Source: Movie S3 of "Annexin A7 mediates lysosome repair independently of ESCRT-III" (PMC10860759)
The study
The authors damage lysosomes in cultured human cancer cells with LLOMe, a compound converted to a membrane-disrupting form inside endolysosomal compartments, and test what annexin A7 (ANXA7), a calcium- and phospholipid-binding protein known from plasma membrane repair, does there.

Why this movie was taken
It is part of a live-imaging set comparing fluorescently tagged annexins during lysosome damage. The cells are living MCF7 breast carcinoma cells stably expressing EGFP-galectin-3 (green), a marker of leaky lysosomes because it binds sugars exposed when the lysosomal membrane is permeabilized. ANXA7-mRFP (red) was introduced by transient transfection, so not every cell need carry it. Single merged two-colour panel, spinning-disk confocal. LLOMe (5 mM) was added after the first frame. The printed clock runs from 0 to about 15 min; the methods describe uneven frame intervals, so use the clock. Scale bar 9 µm.

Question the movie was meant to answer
Does the distribution of ANXA7 change after LLOMe is added, and if so when, where, and how does it relate to galectin-3?

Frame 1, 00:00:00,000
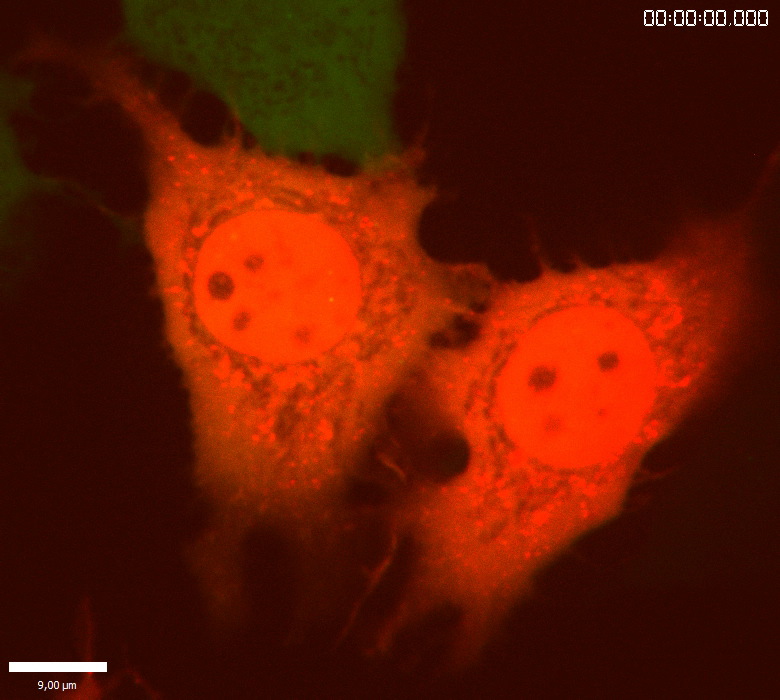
These MCF7 cells are at rest, with nearly all lysosomes intact as far as galectin-3 can report. Lysosomes keep acid, hydrolases and a sugar-coated inner membrane face sealed away from the cytosol. EGFP-galectin-3 is a soluble sugar-binding protein that cannot reach those sugars unless the membrane opens. It is spread evenly through the neighbour without evident ANXA7-mRFP and through cytosol and nucleus of the two transfected cells, where only a few faint points stand out, mostly over the left nucleus. These must count as baseline.

ANXA7 binds acidic phospholipids when calcium is raised, so at resting calcium most should be soluble. Accordingly, ANXA7-mRFP fills the cytosol and, so strongly that the display is at its ceiling, the nucleoplasm, sparing nucleoli and the elongated organelles around the nucleus, probably mitochondria. It also already marks many perinuclear and peripheral puncta. Overexpressed ANXA7-RFP is known to form inert perinuclear aggregates that ignore membrane injury (PMC6491720); ANXA7 on vesicles or mRFP stored in lysosomes are alternatives. Later spots must be judged against this baseline.

LLOMe will next enter endolysosomes, where cathepsin C converts it into membrane-disrupting polymers. Escaping lysosomal calcium could then draw soluble ANXA7 onto damaged membranes, while galectin-3 would mark holes large enough to admit protein. The test is whether, where and in what order each moves.

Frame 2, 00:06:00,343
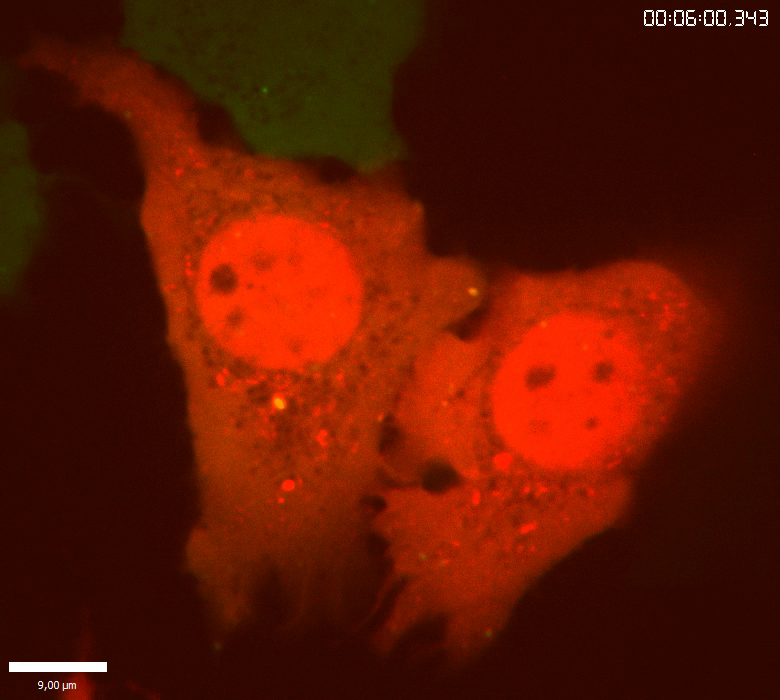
By six minutes some lysosomes are open wide enough to admit protein, but most of the galectin-3 pool is still diffuse. Discrete EGFP-galectin-3 puncta now stand out: one in the neighbour without evident ANXA7-mRFP, one bright spot below the left cell's nucleus, one near that cell's edge and several fainter ones. Leakage therefore occurs with or without the tagged annexin.

ANXA7 is already enriched on some of these ruptured lysosomes. The spot near the left cell's edge carries a clear ANXA7 excess over the surrounding cytosol, and ANXA7 overlaps and fringes the brightest one. Either could be a vesicle that held tag beforehand, and the six-minute gap hides which protein arrived first. Most other ANXA7 puncta lack galectin-3 and are fewer and coarser than before; they may be membranes with smaller lesions, or baseline aggregates that have clustered or left the focal plane.

The diffuse ANXA7 has dimmed in much of the cytosol, but diffuse galectin-3 has also fallen by about a fifth, even in the neighbour, so focus or cell shape probably contributes. The nuclei remain near the display ceiling, so a modest nuclear loss would be invisible.

Both transfected cells have also spread, filling concave margins and losing thin projections, and the elongated dark organelles now look rounder, possibly mitochondria fragmenting under calcium stress.

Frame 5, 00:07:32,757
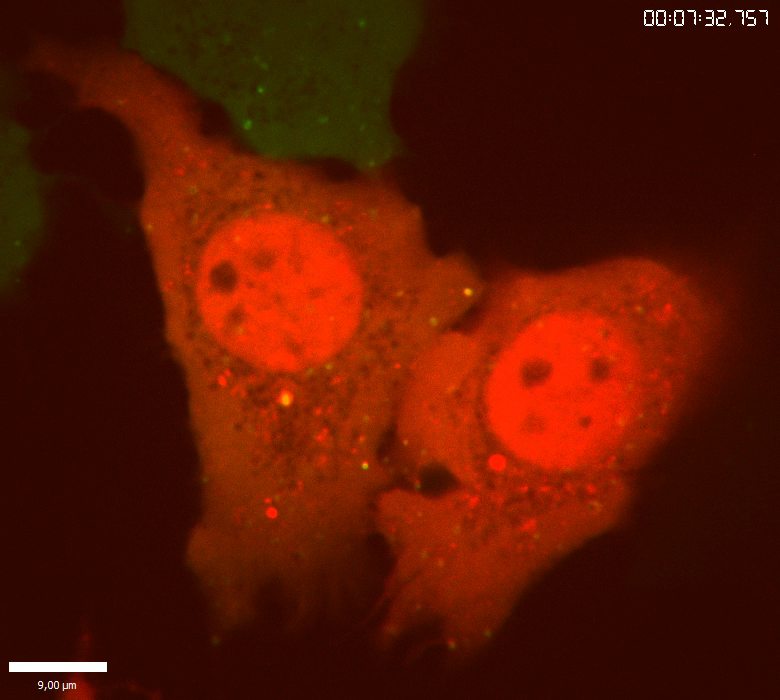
Lysosomal rupture is now spreading through the population: more lysosomes have opened wide enough to expose their inner-face sugars. Clear EGFP-galectin-3 puncta in the transfected cells roughly double or more, from about 20 at 6:00 to over 50, and the ANXA7-poor neighbour goes from one to about ten. Most emerge in the last minute, scattered and unequal, as expected if each lysosome fails once its own cathepsin C has made enough membrane-disrupting product. Diffuse galectin-3 persists, so the soluble pool is far from used up.

ANXA7 joins part of this wave. About a third of the galectin-3 spots show more ANXA7-mRFP than the cytosol beside them, several times the chance level. The clearest is a lysosome near the left cell's right-hand margin, which is faint in both markers at 7:02 and bright in both at 7:32. Others still lack it: a new galectin-3 spot near the contact between the transfected cells shows almost no ANXA7 excess. Bright cytosolic ANXA7 could hide a thin coat, so a third is probably a minimum.

Most coarse ANXA7 puncta remain without galectin-3. One large ANXA7 body has moved about 3 µm away from the left cell's nucleus since 6:00, still galectin-3-negative, so it is a mobile vesicle or aggregate rather than a ruptured lysosome.

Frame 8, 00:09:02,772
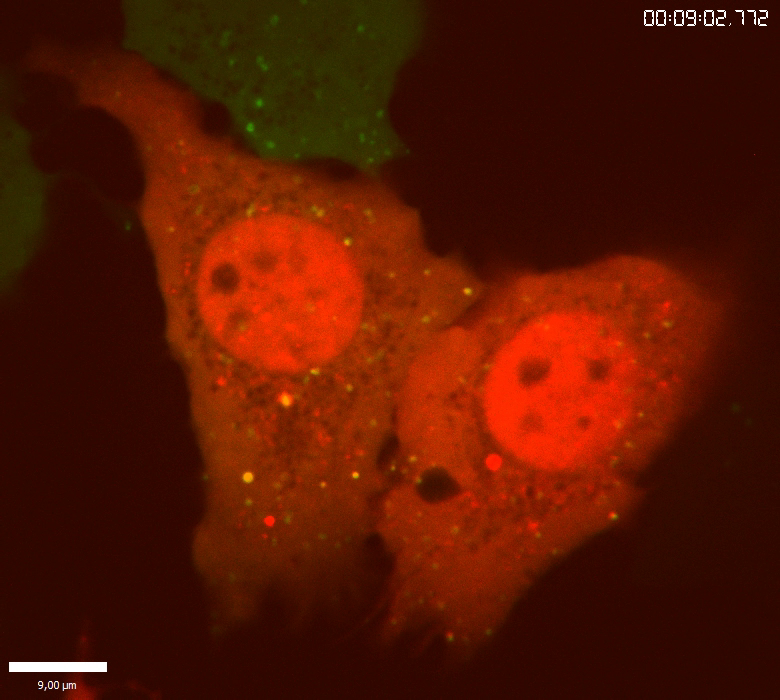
Lysosomal rupture keeps spreading. More lysosomes now bind galectin-3 in the ANXA7-poor neighbour and in both transfected cells, especially around the left nucleus, and the new spots grow in number gradually rather than in one burst. Several brighten over successive half-minutes, probably because more galectin-3 binds as the openings persist or enlarge.

ANXA7 recruitment keeps pace. About half of the galectin-3 spots in the transfected cells now carry an ANXA7-mRFP excess, up from about a third at 7:32. Below the left nucleus, a large spot that was absent at 8:02 carries both galectin-3 and ANXA7 by 8:32 and remains strongly double-positive at 9:02. This fits ANXA7 joining a ruptured lysosome, but a vesicle already holding tag could have moved into focus, and 30-second sampling cannot order the two proteins. Near the contact between the transfected cells, one galectin-3 spot visible since 7:32 still has almost no ANXA7, so galectin-3 binding does not require it.

Meanwhile, some small ANXA7-only puncta near the nuclei fade. If these were lysosomes containing mRFP, rupture could have released it; movement out of focus is the alternative. The large ANXA7 bodies remain galectin-3-negative. Nuclear and cytosolic ANXA7 dim together by roughly a tenth, which favours bleaching over loss from the nucleus.

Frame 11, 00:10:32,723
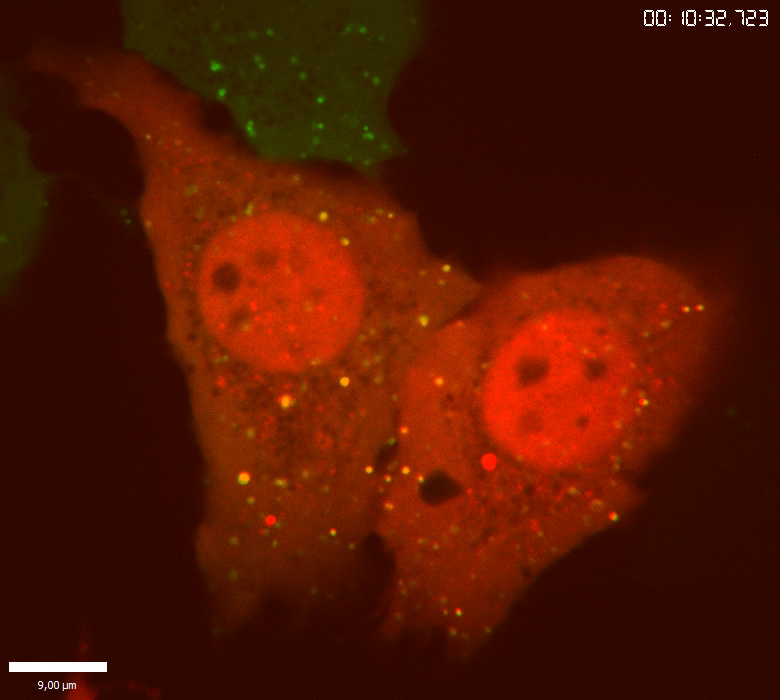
Ruptured lysosomes are gathering ANXA7 as well as galectin-3, though unevenly. Below and to the right of the left nucleus, a lysosome that was faint at 8:32 and stronger in both markers at 9:02 is bright in both by 9:32. In the right cell, several compact double-positive spots appear around the dark gap and at the outer margin. This fits ANXA7 binding damaged membranes, probably drawn by locally escaping calcium.

Some lysosomes now give a hint of order. The brightest galectin-3 spot above the left nucleus, visible since 7:02 with little ANXA7, gains clear ANXA7 by 10:02. A galectin-3 spot near the contact between the cells stays nearly ANXA7-free until about 10:02 and carries it by 10:32. Galectin-3 also brightens as ANXA7 arrives at both, so a second injury or a second vesicle joining is possible. The neighbour's lysosomes also keep gaining galectin-3, so rupture is still progressing there.

Nuclear and cytosolic ANXA7 again fall together by about a tenth, as bleaching would produce. Small ANXA7 puncta stand out over the left nucleus, partly because its signal has dropped below the display ceiling; most lack galectin-3, so they are probably baseline accumulations in, above or below the nucleus. No continuous nuclear rim is evident. The two large ANXA7 bodies still lack galectin-3, so they are probably not ruptured lysosomes.

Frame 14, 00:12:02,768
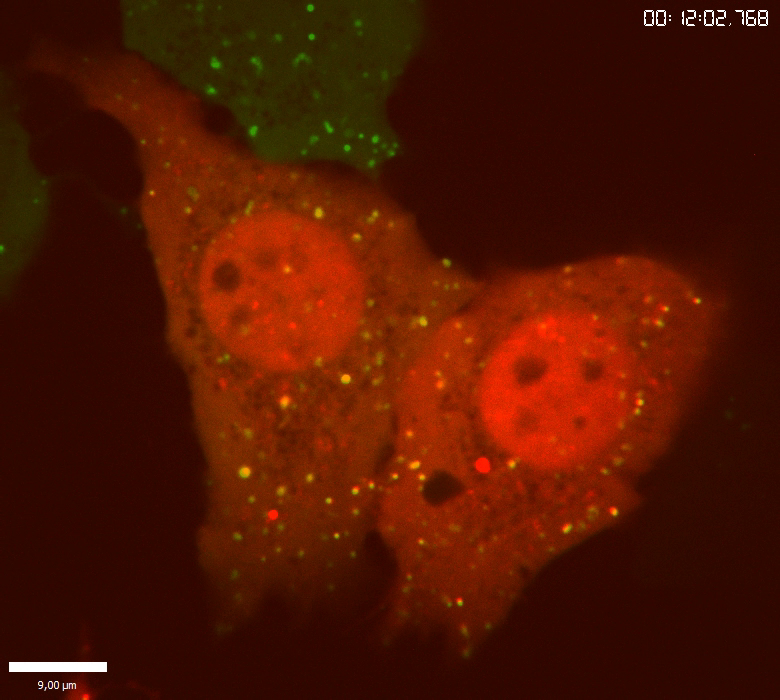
Lysosomes are still rupturing, and many that have already opened keep loading galectin-3. New galectin-3 spots appear beside and below the left nucleus, around the dark gap in the right cell and along that cell's lower margin, while the ANXA7-poor neighbour's spots become brighter and more clustered. The diffuse galectin-3 pool persists.

ANXA7 now sits on the majority of ruptured lysosomes: about six in ten galectin-3 spots in the transfected cells carry a local ANXA7-mRFP excess, and most of the brightest do. Recruitment therefore follows rupture as it spreads. The two large double-positive lysosomes below the left nucleus stay strongly positive for both markers; they are bright enough to approach the display limit, so small shifts in their balance cannot be read. At several spots ANXA7 and galectin-3 lie slightly side by side. A consistent channel offset of about 0.1 µm, plus movement between exposures, explains much of this, so separate membrane patches need not be invoked.

Over the left nucleus, one galectin-3 spot, faint at 10:32, has become bright with a modest ANXA7 signal. It is probably a damaged lysosome above or below the nucleus, although a spot inside it cannot be excluded. Nuclear and cytosolic ANXA7 keep dimming in parallel, so no selective nuclear loss is seen. The large ANXA7-only bodies remain unruptured by this test.

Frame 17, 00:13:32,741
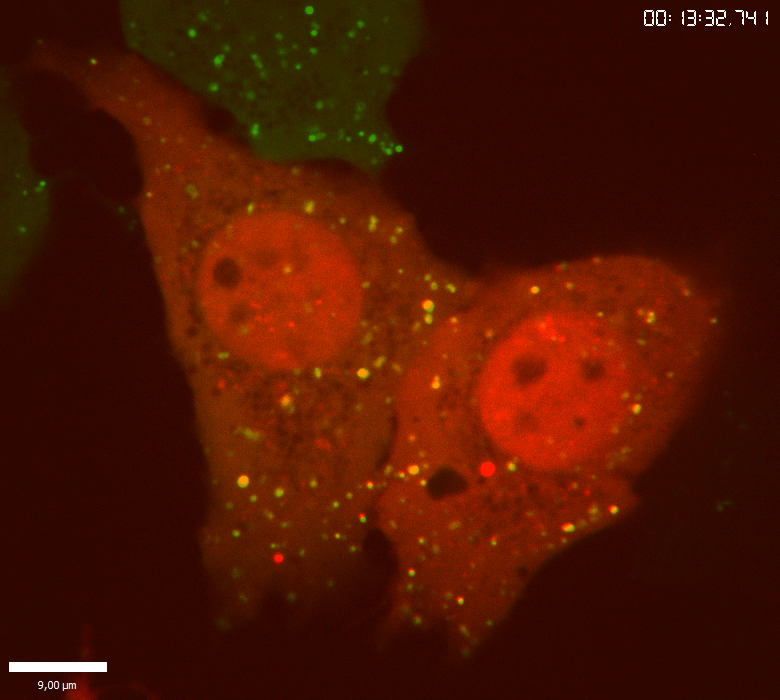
Ruptured lysosomes continue to acquire ANXA7 as well as galectin-3, so recruitment has not ended. Near the contact between the two transfected cells, where only faint galectin-3 spots were present at 12:32, a large lysosome strongly positive for both markers appears by 13:02 and persists at 13:32. It either gained both proteins within 30 seconds or moved into focus already coated. A smaller one beside it stays richer in galectin-3. The two established lysosomes below the left nucleus remain strongly double-positive.

Across the transfected cells, lysosomes with more galectin-3 generally also hold more ANXA7, as expected if both report the extent of membrane damage, although being in focus brightens both together. The touching pair shows that individual lysosomes still depart from this trend, perhaps through differences in local calcium or exposed lipid. Order of arrival stays unresolved for most.

The neighbour's galectin-3-positive lysosomes keep increasing and regrouping. The large ANXA7-only body in the left cell travels about 4 µm toward the cell's lower margin without retaining galectin-3, so it still behaves as a mobile, unruptured compartment or aggregate. Nuclear ANXA7 falls by a further 8%, matched by the cytosol, which is what bleaching would give.

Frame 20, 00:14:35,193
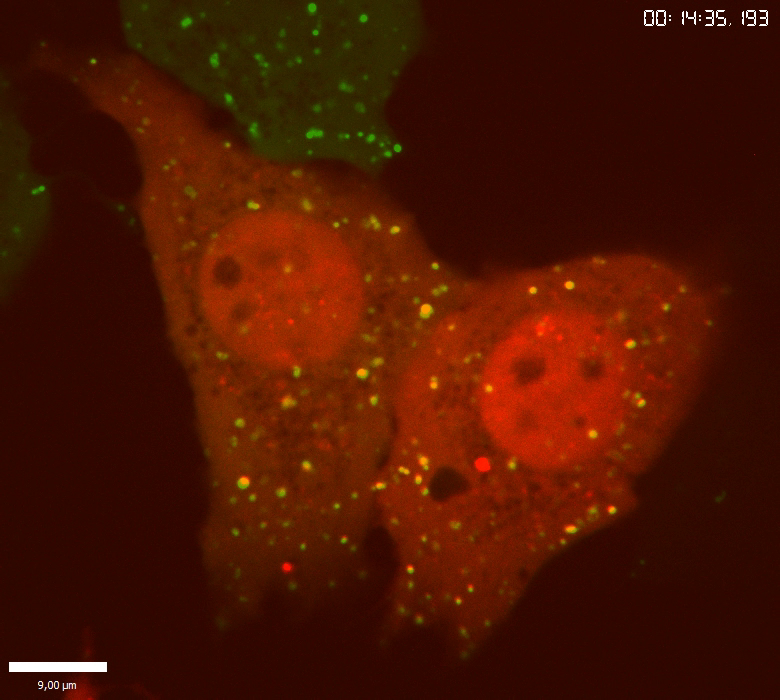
Ruptured lysosomes keep gaining and holding ANXA7 through this last minute, and damaged compartments crowd together and move apart. Below the left nucleus, a lysosome that was only weakly positive for both markers at 13:32 becomes bright in both by 14:02, with its ANXA7 excess more than doubling; a jump in damage or movement into focus could do this. At the contact between the transfected cells, the large double-positive lysosome and its galectin-3-richer neighbour close their gap and overlap by 14:20 without merging into one signal. ANXA7 aggregates vesicles in vitro (PMC6491720), so tethering is possible, but chance overlap would look the same. Beside the dark gap, a large double-positive spot elongates and shifts while smaller ones around it separate; this is a rearranging cluster, and division is not shown.

Two spots positive for galectin-3 and ANXA7 appear over or at the edge of the right nucleus, at 14:02 and 14:20. They are probably damaged lysosomes above or below it.

Soluble ANXA7 in nucleus and cytosol keeps falling, and faster per minute now that exposures come twice as often, which identifies bleaching as the main cause. Recruitment is therefore local rather than a wholesale shift. The large ANXA7-only bodies still exclude galectin-3. Meanwhile, the ANXA7-poor neighbour retains many bright, clustered galectin-3 spots, with no obvious clearance yet.

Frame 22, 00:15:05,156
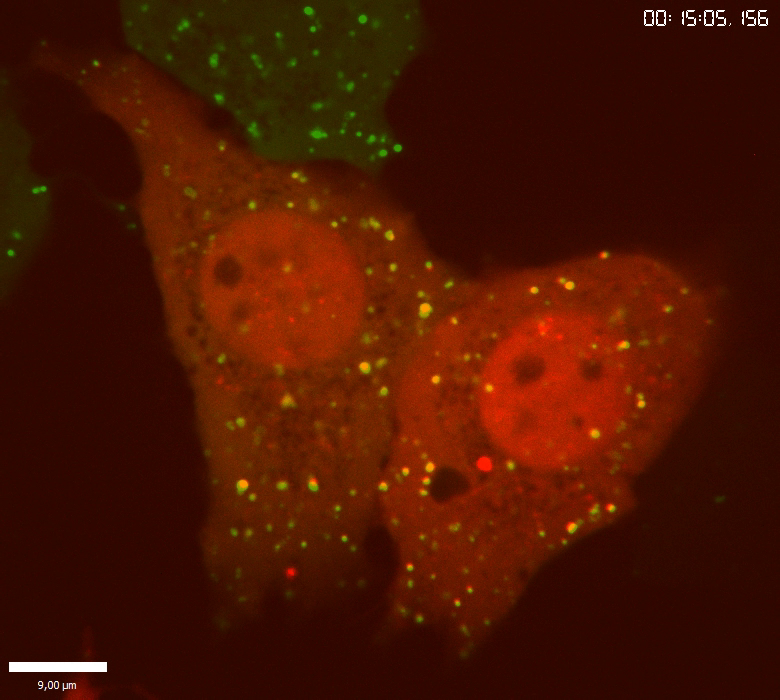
Ruptured lysosomes still hold ANXA7 at 15 minutes, with little net change over the last half minute. About six in ten galectin-3 spots in the transfected cells carry an ANXA7 excess, close to the plateau reached by about 12 to 13 minutes, while the number of galectin-3 spots still creeps up there and in the upper neighbour, so rupture continues slowly. The far-left neighbour, which lacks evident ANXA7-mRFP, keeps a few bright galectin-3 spots without a clear gain.

Below the left nucleus, the lysosome that became bright in both markers at 14:02 seems to move about 3 µm between 14:35 and 14:50 and carries both with it. It was already double-positive, so it does not show galectin-3 preceding ANXA7. This fits a damaged lysosome that can still be transported, though a second vesicle entering focus could look the same.

The touching pair at the cell contact stays together with distinct compositions, which fits tethering better than fusion. Beside the dark gap, damaged lysosomes bunch and then separate, so that grouping is loose. Several lysosomes show galectin-3 displaced to the same side of ANXA7, as a channel offset would produce.

Nuclear ANXA7 remains well above cytosolic and the large ANXA7-only bodies still lack galectin-3. Overall, ANXA7 redistributes locally to many ruptured lysosomes; whether it seals them is not shown.

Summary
Lysosomes confine hydrolases behind a membrane with a sugar-coated inner face. LLOMe is converted inside them into a membrane-disrupting form, and soluble galectin-3 binds those sugars once openings admit protein. At 0:00 galectin-3 was almost entirely diffuse, while ANXA7 filled cytosol and nucleoplasm and already marked many puncta. By 6:00 a few lysosomes had ruptured. Galectin-3 spots then multiplied gradually, from about 20 at 6:00 to nearly 190 at 15:05 in the transfected cells, and also in neighbours without evident ANXA7-mRFP, as expected if lysosomes fail individually. The diffuse galectin-3 pool never ran out.

ANXA7 lost roughly a fifth of its baseline puncta by 6:00–7:32. It was already enriched on some galectin-3-positive lysosomes at 6:00, on about a third at 7:32, half at 9:02 and six in ten from about 12:00, against 3–5% by chance. Calcium escaping from damaged lysosomes probably draws it there, but calcium was not imaged. Much ANXA7 stayed soluble. Nuclear and cytosolic signal fell together, at a rate set by exposures rather than minutes, so bleaching explains most of it and no selective nuclear loss was seen. No clearance of galectin-3 was evident.

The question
Largely answered. ANXA7 does change distribution: it accumulates locally on a growing share of ruptured lysosomes in both cells, detectably by 6:00–7:32 and strikingly from 8:32 below the left nucleus. The brightest galectin-3 spots nearly all carry it late on. In the companion movies, tagged ANXA2 and ANXA5 show far less enrichment on galectin-3 spots, so neither cytosolic background nor a general annexin response accounts for it. Order is mostly unresolved: at most sites both signals rise within one 30-second step, and at plasma-membrane wounds ANXA7 begins to accumulate within 20 s (PMC6491720). Near the cell contact, a lysosome held galectin-3 from 7:32 with almost no ANXA7 until about 10:02–10:32, and one above the left nucleus behaved similarly; galectin-3 probably came first there, though a second vesicle could have joined. Nothing shows whether ANXA7 seals lysosomes, and this movie has no vehicle or mRFP-only control.

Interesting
1. Two large ANXA7-mRFP bodies never retain galectin-3 from 6:00 to 15:05, and one travels several micrometres. Inert aggregates of overexpressed ANXA7-RFP, already reported in these laboratory models (PMC6491720), are the likeliest identity; intact lysosomes storing tag are an alternative. Their persistence is certain, their identity is not. LAMP1 and pH markers, plus mRFP alone, would test this.

2. Lysosomes with more galectin-3 generally hold more ANXA7, yet some differ in ratio even when touching (13:32–15:05). Both proteins may scale with membrane damage, with local calcium or exposed lipid adding variation. I am confident of the trend, though focus strengthens it, and unsure of the cause; display saturation blurs ratios in the brightest spots. Lysosome-tethered calcium sensors, calcium chelation and calcium-binding mutants, imaged in fast, registered volumes, would test it.

3. Between 0:00 and 7:32 the transfected cells fill in concave margins and narrow the gap between them, their footprint growing by about a tenth, while elongated dark organelles, probably mitochondria, become rounder. Calcium signalling or lysosomal exocytosis could add membrane and reshape organelles. The shape change is clear; its link to LLOMe is uncertain. Vehicle controls, calcium chelation, mitochondrial dyes and surface LAMP1 staining would separate these.

